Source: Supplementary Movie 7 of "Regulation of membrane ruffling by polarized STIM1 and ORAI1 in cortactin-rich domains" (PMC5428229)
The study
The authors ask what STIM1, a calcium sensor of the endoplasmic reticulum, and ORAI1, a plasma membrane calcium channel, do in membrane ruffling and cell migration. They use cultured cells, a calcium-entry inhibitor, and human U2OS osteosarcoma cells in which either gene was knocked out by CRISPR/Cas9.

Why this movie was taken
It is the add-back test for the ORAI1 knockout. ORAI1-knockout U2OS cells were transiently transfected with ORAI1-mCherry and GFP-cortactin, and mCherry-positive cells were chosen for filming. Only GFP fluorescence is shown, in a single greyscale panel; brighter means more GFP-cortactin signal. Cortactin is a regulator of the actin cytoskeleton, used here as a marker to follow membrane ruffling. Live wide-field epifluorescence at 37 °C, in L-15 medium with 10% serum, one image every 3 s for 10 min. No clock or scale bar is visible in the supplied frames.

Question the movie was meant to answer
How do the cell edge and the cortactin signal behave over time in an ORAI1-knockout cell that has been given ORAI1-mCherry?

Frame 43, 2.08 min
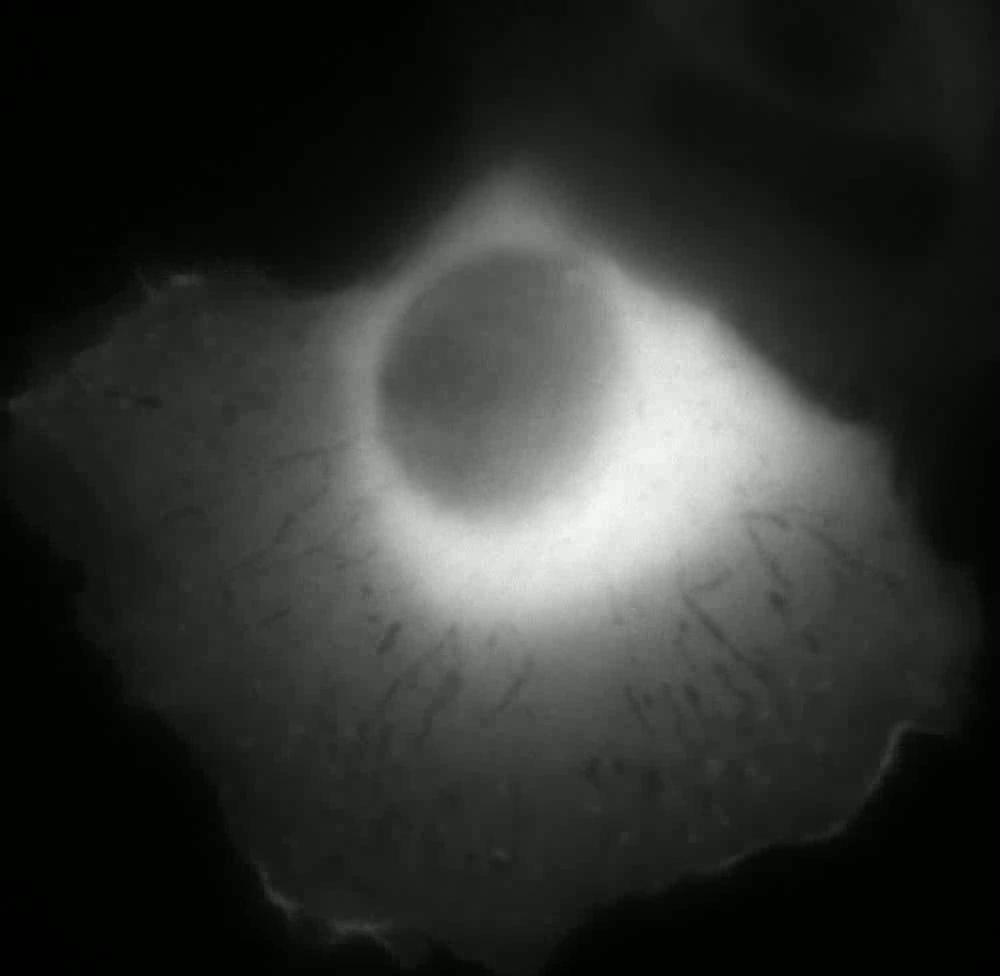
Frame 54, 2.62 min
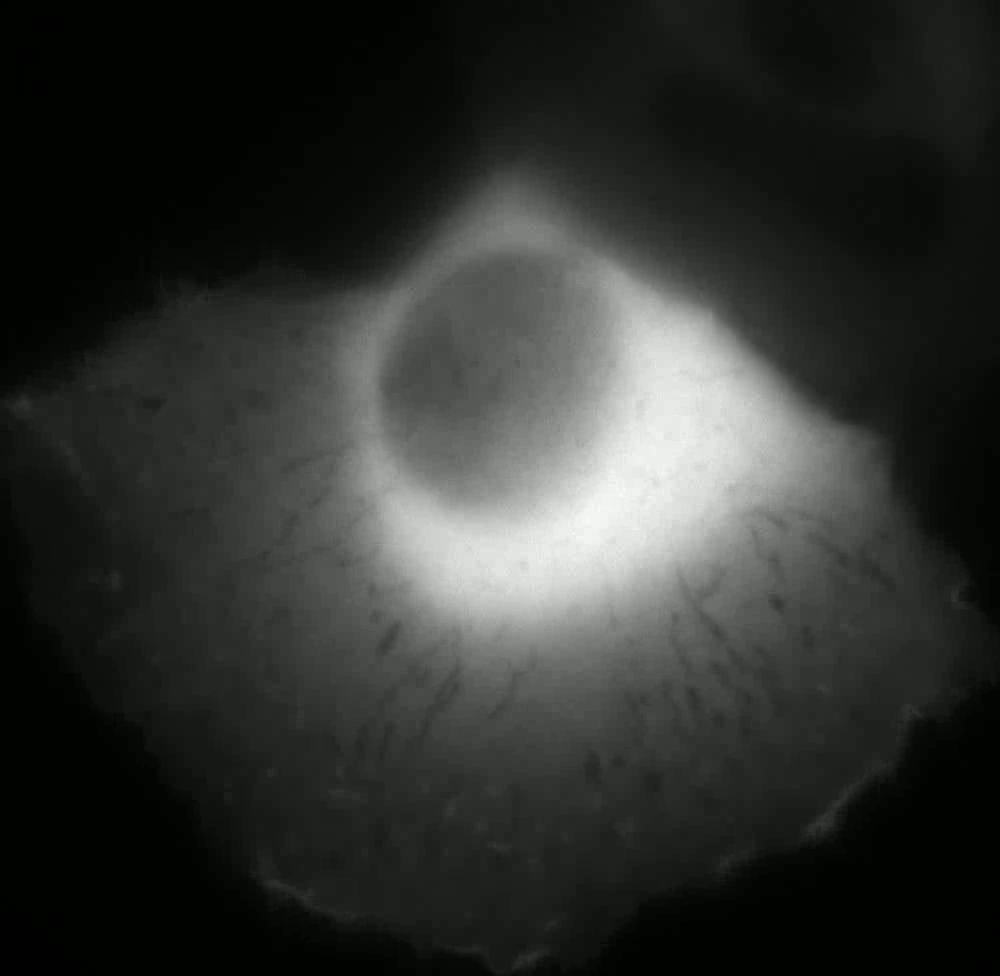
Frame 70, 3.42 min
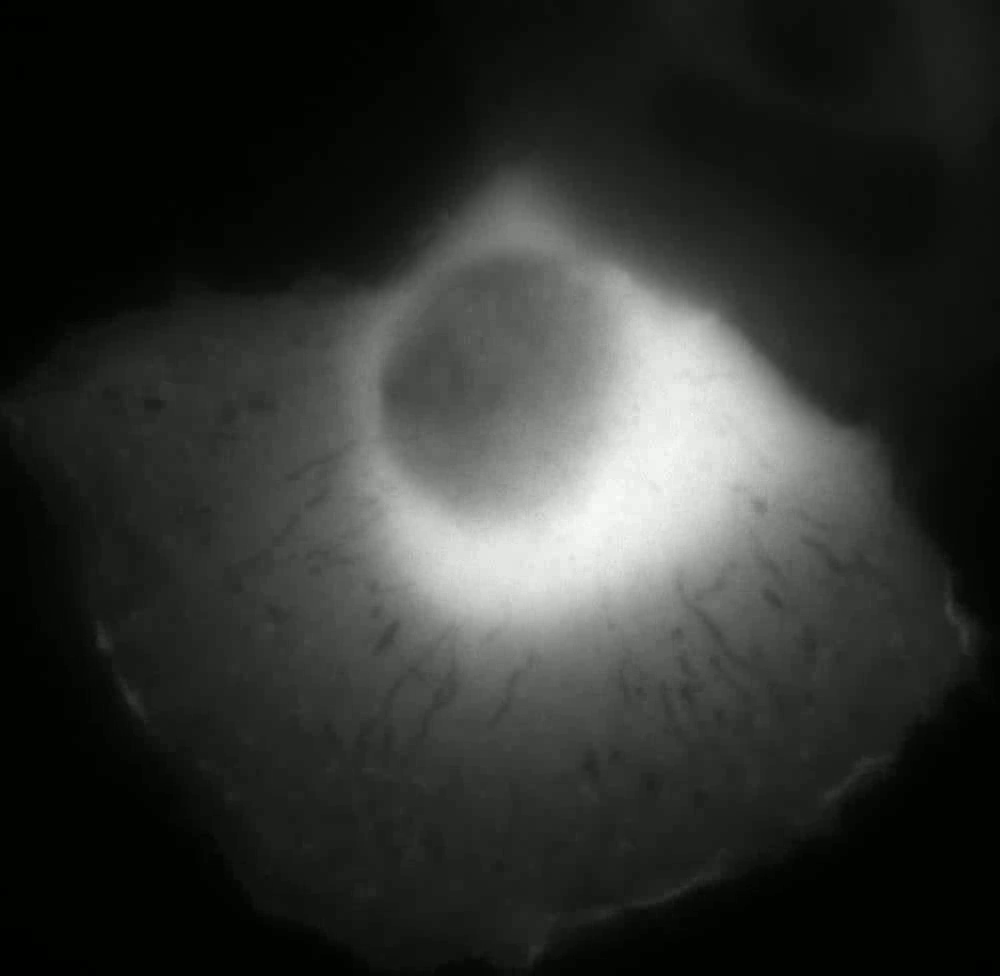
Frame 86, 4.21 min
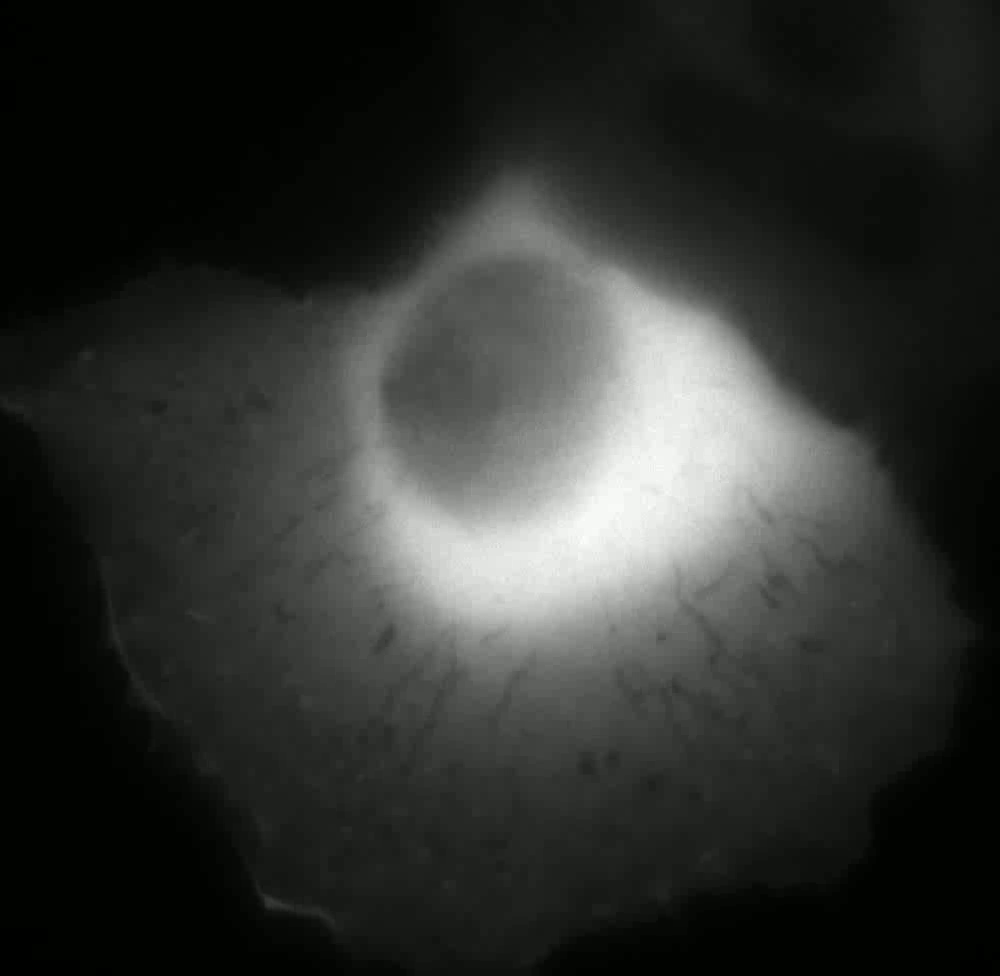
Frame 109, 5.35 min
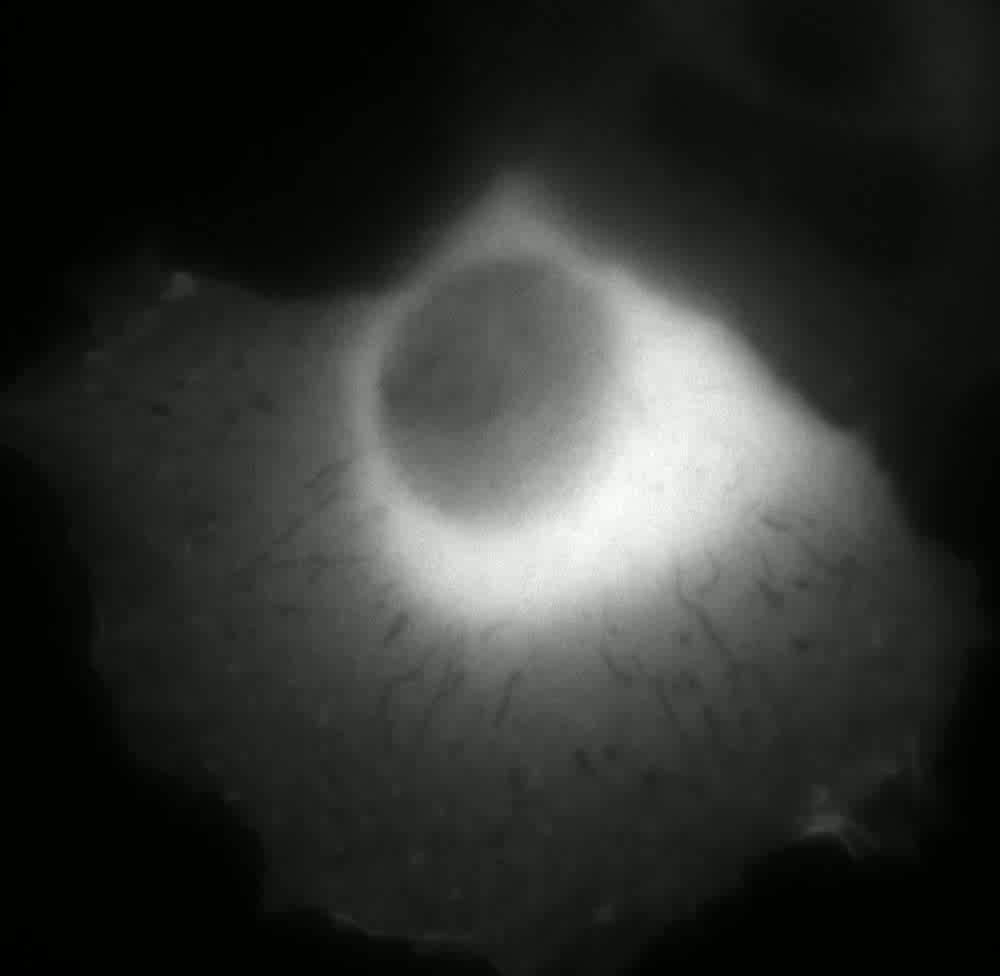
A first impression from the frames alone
Cortactin lines appear on withdrawing or paused edges, while most new protrusions are cortactin-poor. Seen in frames: sharp cortactin lines mark withdrawn or withdrawing margins (2.08, 3.71-4.21, 5.94, 7.43, 8.81-9.21 min). Freshly advanced margins are dim and veil-like (2.62, 6.78, 9.70-10.00 min). Known: cortactin normally binds branched actin in lamellipodia, so enrichment at advancing fronts would be the simple expectation. Inference: in this cell cortactin may mainly report ruffling, compaction or late-stage networks, so marginal cortactin brightness would not equal protrusive activity. Folded membrane in wide-field is the main rival explanation, and the correlation measured earlier was weak.

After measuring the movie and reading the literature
Bright cortactin rims mark withdrawing cell edges
In one filmed cancer cell, sharp bright lines of the actin-binding protein cortactin sat on edges that were pulling back on average in 9 of 10 measured episodes, while freshly pushed-out edges mostly lacked them; why the lines are bright was not tested with a marker.

The test that would decide why these lines are bright, a ratio to a volume or membrane marker, cannot be run on this movie. What can be settled is when they appear.

A cell testing its surroundings pushes out thin sheets and pulls many back. In this ORAI1-knockout U2OS cell given ORAI1 back, the first reader noticed that sharp GFP-cortactin lines sit on withdrawn or paused edges. The pixels agree. On the left flank a dim veil withdraws and a line forms where it stops; on the right flank a line spans a withdrawing bay, and a dim veil later grows beyond it. Mean edge velocity is inward in 9 of 10 line episodes (8 of 9 at a second threshold). Of line points, 62-73% are retracting and 8-9% advancing, against about a third and 36-39% elsewhere. Lines lie on 16-20% of fast-withdrawing edge but 0.4-1.4% of fast-advancing edge, and their mean velocity is beyond all 56 time shifts.

Several results narrow this. One event near 7.5 min is on an advancing edge. The edge is further out 90 s later in only 6 of 10 episodes, so a line does not reliably announce a new protrusion. Overall rim brightness has no correlation with velocity, so the relation concerns sharp lines only, by a score chosen after that null. The last 30 frames were judged by eye.

The tendency recurs in 3 of 5 other movies: wild-type U2OS, STIM1 add-back (small) and C2C12. It is not distinct in the nearly still ORAI1 knockout, and absent in the two-colour movie. Even in the wild-type movie, fast-advancing edges carry more lines than paused ones. It is therefore neither special to ORAI1 add-back nor a general rule.

Ordinary ruffling, with withdrawn sheet folding or piling up, is the best account (about 65%). Summed light across the margin needs no net gain in 2 of 3 windows; in the third it rises about 25%, leaving room for inflow or recruitment. Folding, recruitment and a 'late-stage network' all remain untested.

The paper prints an arrowed line, kymographs and a cycling cortactin trace for this cell, without relating them to edge direction in the parts read. The nearest paper opened, PMC2973953, links cortactin to lamellipodial retraction and ruffling; another finds cortactin throughout protruding networks. What remains is a measured case of known ruffling behaviour and a caution: in this cell, a bright cortactin line usually does not mean the edge is advancing.

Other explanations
1. Cortactin recruitment to a withdrawing or stalled edge, about 25% as main cause. For: +25% summed light in 1 of 3 windows. Against: the other 2. Not separable from thickness here.
2. Segmentation artefact, under 5%. Two thresholds agree and it is visible by eye; a bright rim would push a threshold edge outward, against the finding.
3. General rule that cortactin brightness opposes protrusion: not supported. Clear in 3 of 5 other movies; in Movie 8's right-hand cell rim cortactin rises slightly with advance (rho 0.12; mean 7.7 to 10.1).
4. ORAI1 add-back effect: not supported, since one wild-type U2OS movie and one C2C12 movie show the same sign. With one movie per condition, a difference in strength cannot be judged.
5. Focus drift or bleaching: unlikely. Whole-frame mean changes by a few percent and margins brighten and dim at different times; focus was not measured separately.

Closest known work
Nearest opened: PMC2973953 (keyword passages). EGF-stimulated carcinoma lamellipodia extend then retract; cortactin loss impairs retraction, and a phospho-mutant gives labile, more ruffling lamellipodia. Same: cortactin linked to retraction and ruffling. Differs: the passages read do not time cortactin brightness against edge velocity. What is left as new is only that timing, in one add-back cell and, more weakly, three other movies.
PMC13015326 (preprint, opened, keyword passages): cortactin throughout the network during protrusion; this argues against 'cortactin-poor protrusion' as a rule.
PMC5923236 (opened, keyword passages): actin, Arp3 and VASP aligned to protrusion onset with a diffuse volume control. Actin and Arp3 mostly rise with protrusion, but in one cluster Arp3 begins to rise about 50 s before onset. No cortactin in the passages returned.
Not opened: PMC12752515 (abstract opening: Rap2 recruited to 'retracting lamellipodia ruffles'), PMC7171199 (ORAI1 at U2OS leading edges), PMC11507850 (ruffle review).
Established background, from general knowledge: withdrawn lamellipodia rise into ruffles. The classical papers were not found in these searches.

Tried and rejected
Polar kymograph with extrapolated rim excess: null pooled correlation; replaced by a ridge score chosen after that null, so the choice is post hoc. Lower-left window in a check gave no usable angles. Movie 8 first used the ORAI1-GFP channel, then a poor cortactin mask; redone with a GFP mask. There, cortactin/ORAI1 on ridges is 0.57 against 0.51 in the right-hand cell, and 1.92 against 0.80 with both cells pooled (they appear to differ in expression). It does not settle folding versus enrichment, and ORAI1 is reported to associate with cortactin, so it is not a neutral membrane marker. Upper margins and the lobe were excluded because of glow.

